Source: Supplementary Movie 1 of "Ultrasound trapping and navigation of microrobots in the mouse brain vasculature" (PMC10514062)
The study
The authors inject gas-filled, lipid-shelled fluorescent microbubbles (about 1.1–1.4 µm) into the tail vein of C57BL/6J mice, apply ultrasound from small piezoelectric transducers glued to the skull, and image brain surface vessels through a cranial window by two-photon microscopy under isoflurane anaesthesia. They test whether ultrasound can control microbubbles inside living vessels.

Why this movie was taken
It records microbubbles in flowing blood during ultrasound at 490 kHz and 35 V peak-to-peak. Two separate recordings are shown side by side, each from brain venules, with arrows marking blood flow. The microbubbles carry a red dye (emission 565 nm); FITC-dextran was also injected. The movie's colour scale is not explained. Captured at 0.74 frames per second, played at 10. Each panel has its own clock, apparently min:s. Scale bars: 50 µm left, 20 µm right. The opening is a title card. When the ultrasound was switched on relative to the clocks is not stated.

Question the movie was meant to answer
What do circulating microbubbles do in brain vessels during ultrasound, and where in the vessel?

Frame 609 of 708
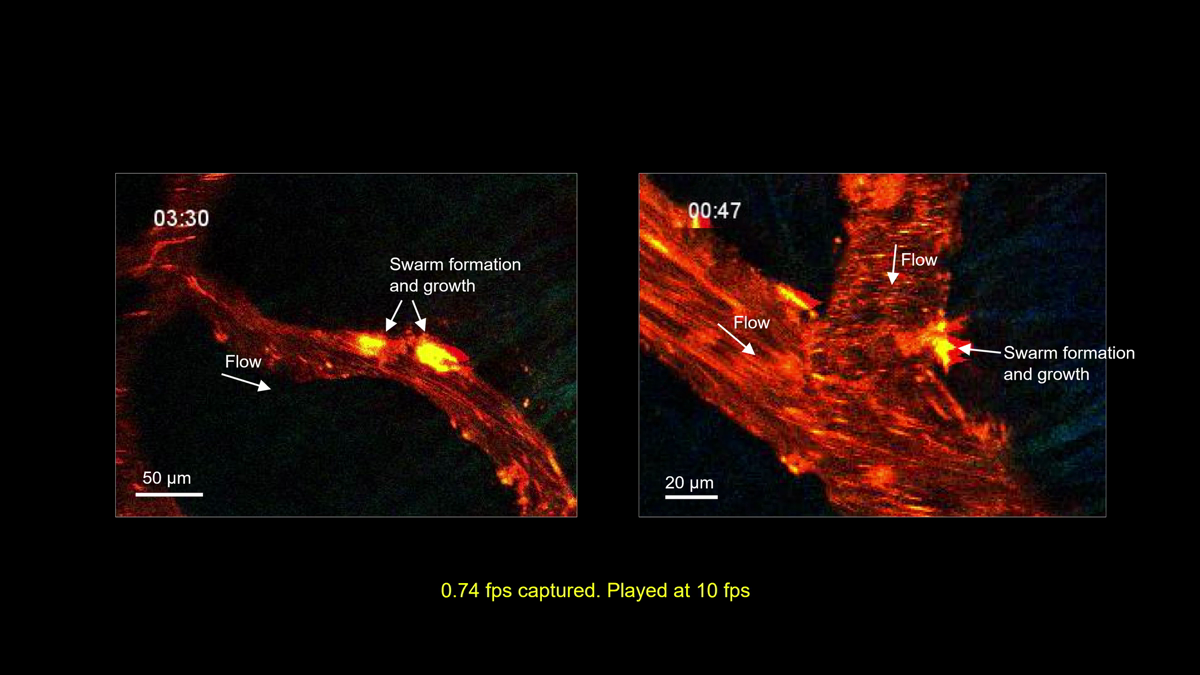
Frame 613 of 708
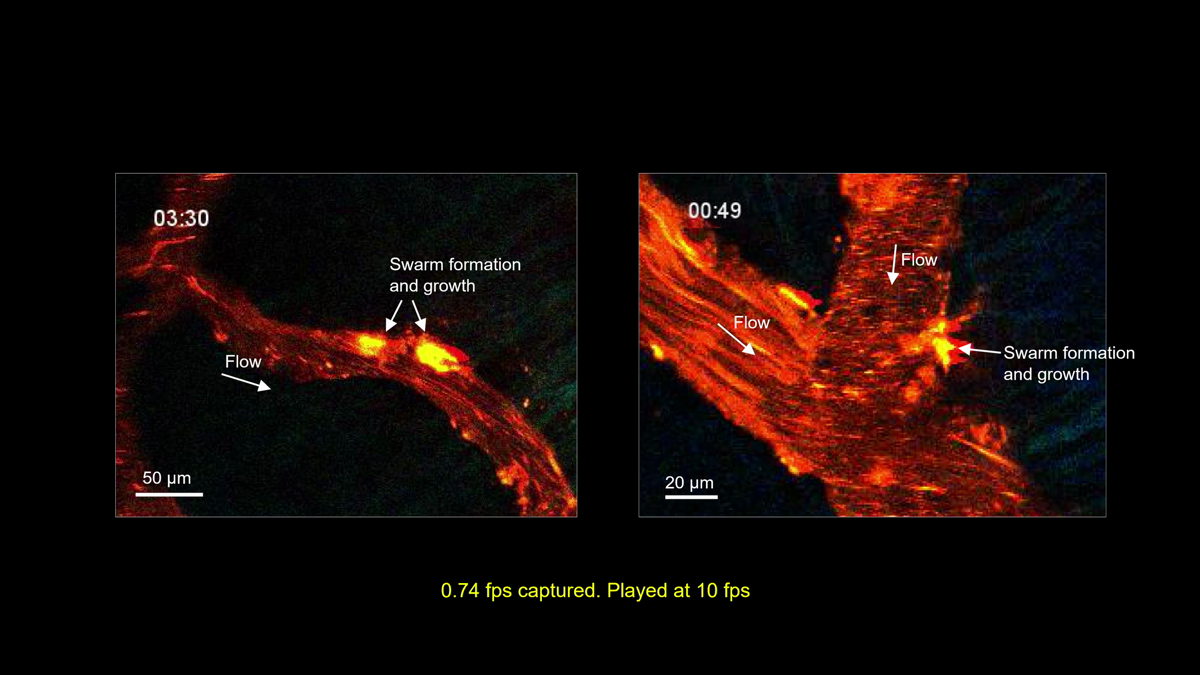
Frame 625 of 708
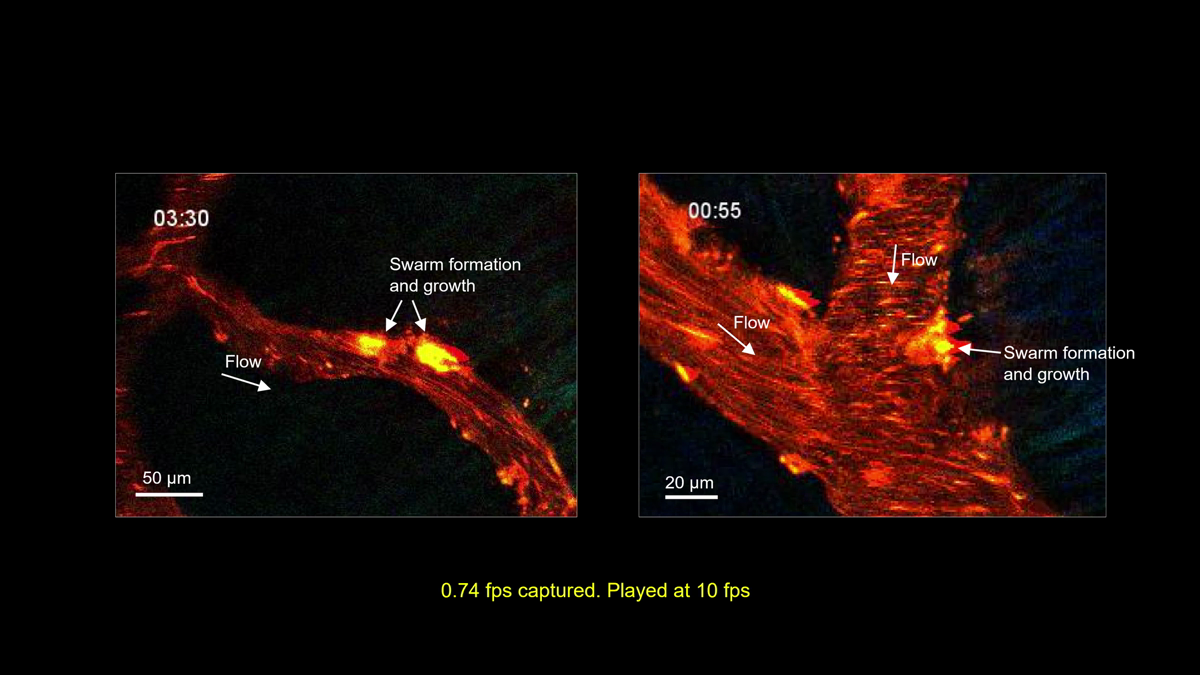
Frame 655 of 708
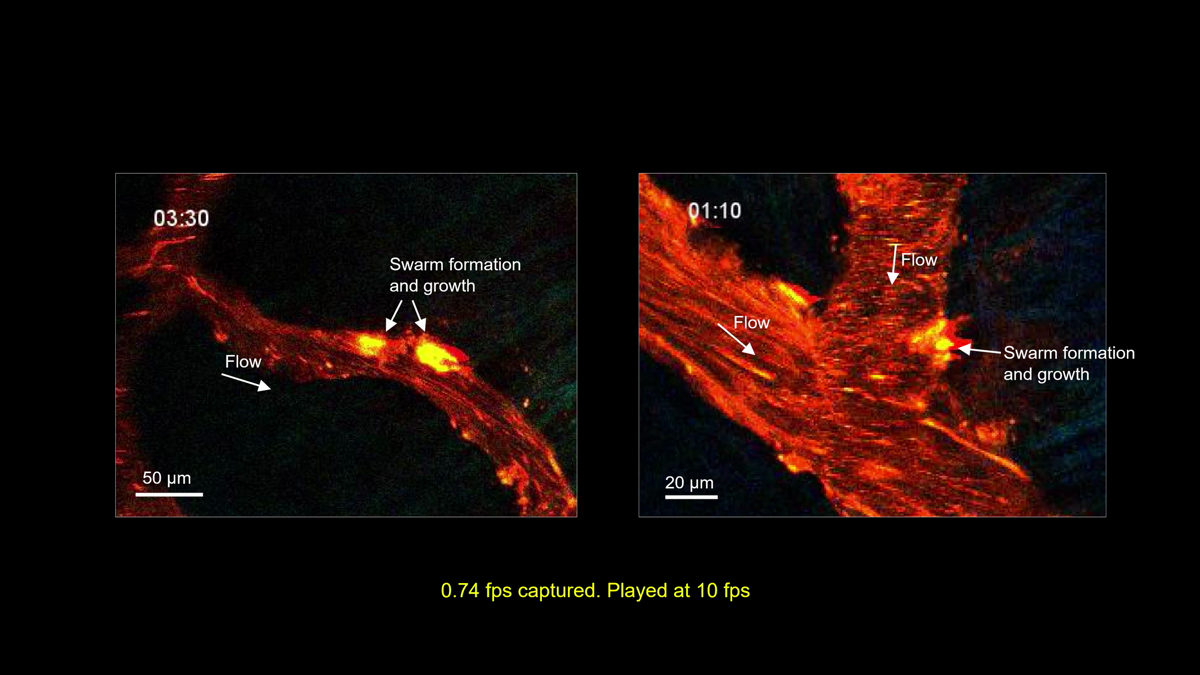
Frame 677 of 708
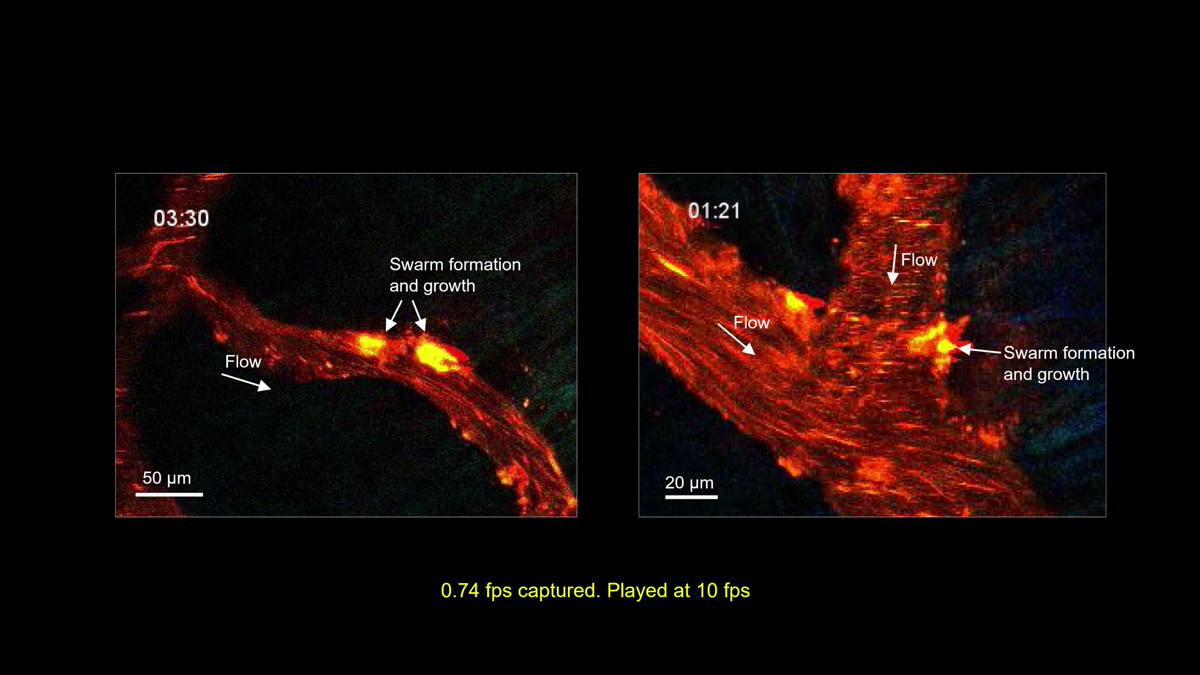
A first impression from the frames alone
Signal escapes into tissue about half a minute after a wall cluster forms, suggesting local venule leakage. Frames: the cluster appears at about 0:16. From about 0:49 to 0:55 a mottled signal appears in the tissue beside it. By 1:10 it is weaker near the wall and has reached tissue farther away, while tissue between the tributaries stays dark. Established: strongly driven microbubbles can open venule walls. Inference: a cluster held on the endothelium makes a local opening after a delay. The background mentions trapping but not leakage, and neither the movie's title card nor its labels mention it.

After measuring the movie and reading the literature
Signal escapes venules beside parked bubble clusters
In 2 of 2 recordings in this movie, fluorescent signal suddenly appears outside a brain venule beside a cluster of ultrasound-held bubbles and spreads tens of micrometres, which looks like a local leak that the paper does not mention; whether the cluster caused it is untested.

What cannot be tested comes first. The file has no separate dye channels, no depth stack, no ultrasound on/off times and no matched control, so the claim that a bubble cluster opened the vessel rests on place and timing in two events. The escape of signal itself is well supported.

Lipid-shelled bubbles gather on the walls of brain surface venules under ultrasound. In the confluence recording the cluster is measurable by about 20 s and steady at about 150 µm2 by 33-41 s. At 47-49 s a spur extends from it into tissue. Red signal about 10-23 µm from the wall climbs from 10.6 to 48 within two acquired frames, peaks at 56 at 53 s, then halves while farther bands rise in order. The front moves from 22 to 40 µm in about 10 s and the area reaches about 2200 µm2. The cluster's size is flat during the jump, which argues against scattered light.

The other recording does the same, which the first reader missed. At about 0:38-0:41 signal bursts out on the cluster side, covers over 3000 µm2, and the diffuse part later fades, leaving bright spots. So the count is 2 of 2 recordings in this movie. Delay after cluster formation can be timed in only one.

Several measurements pull the other way. The confluence recording drifts in depth, near-wall signal crept up before the step, other tissue brightened slowly, and some far signal dims when the plane partly returns. The left vessel slowly looks wider. A second left cluster had only a slow rise in the nearby tissue measured. Of the other three movies, none shows an onset: Movie 2's small moving swarm has no plume, Movie 3 has spots from the start, Movie 4 is untestable. Drift explains slow changes but not an abrupt, ordered, lasting plume seen twice.

The paper does not mention it. Fig. 5 displays these recordings with black tissue. Its live leak test used ultrasound without bubbles; with bubbles, histology of two spots showed intact endothelium, which limits any claim of large damage but does not address a local leak at a parked swarm.

Ultrasound-driven bubbles opening vessels is well known. The nearest paper opened reports two-photon leakage from cortical venules; others show bubbles piercing vessels in chick membrane and brain slices. What is left as new is a leak located at a visible, acoustically parked swarm in flowing brain venules. Raw channels, a stack after the event, and swarms held for different times would decide it.

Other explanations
1. Focus drift as the full cause: about 6%. For: real drift in the confluence recording; partial co-variation of far red with the plane. Against: step within two acquired frames, ordered outward arrival, near bands stay when the plane moves back, equally sharp step in the steadier left recording. Drift probably explains the slow pre-event rise and may explain the late lower-left rise.
2. Scattered light or blooming: about 1%. Against: cluster area flat (146-158 µm2) from 41 to 55 s while near tissue rises about five-fold then halves; texture is mottled.
3. A side branch or small vessels filling: about 5%. Against: no tube, no flow streaks, thousands of µm2, diffuse decay. Not excludable without a stack.
4. Leakage that is real but not caused by the cluster (window surgery, laser, injection, weak vessel; the cluster may even settle at a weak spot): about 20%. For: no controls; Movie 3 has tissue signal from the start; 0 of 2 measurable other movies show onset at a swarm. Against: both events begin beside a cluster.
5. Editing or contrast change: under 1%; other regions do not step.

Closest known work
Nearest, PMC7778596 (opened): two-photon imaging of focused ultrasound plus microbubbles in rat cortex; leakage in 34 of 354 vessel segments, 11% of venules, mostly fast, with dextran clouds beside vessels. Same: live focal leakage including venules. Left as new: a visible bubble cluster at the leak site, under navigation-type ultrasound.
PMC10945333 (opened): chick membrane; bubbles leave microvessels and blood cells leak at the exit point. Differs: 0.5-3.5 MPa, ms pulses, not brain.
PMC11798480 (opened): rat brain slices; bubbles cross walls and travel tens of µm, with dye escape. Differs: no flow, 1 MHz, rare at low pressure.
PMC10887035 (abstract only): drug extravasation during Acoustic Cluster Therapy in tumours.
PMC10514062 (source, opened): reports no disruption.
Seven searches found no report of leakage at an acoustically trapped swarm in brain venules; that is a limited search.

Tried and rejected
Repeated or spliced frames; focus drift, present but not sufficient; bloom from cluster growth; global brightness change; side-branch filling. Could not be run: separation of FITC from bubble dye (merged, unexplained colours), depth check, cluster-to-leak delay on the left, voltage or dwell dependence. No diffusion coefficient fitted. The second left cluster was not tested for its own step.

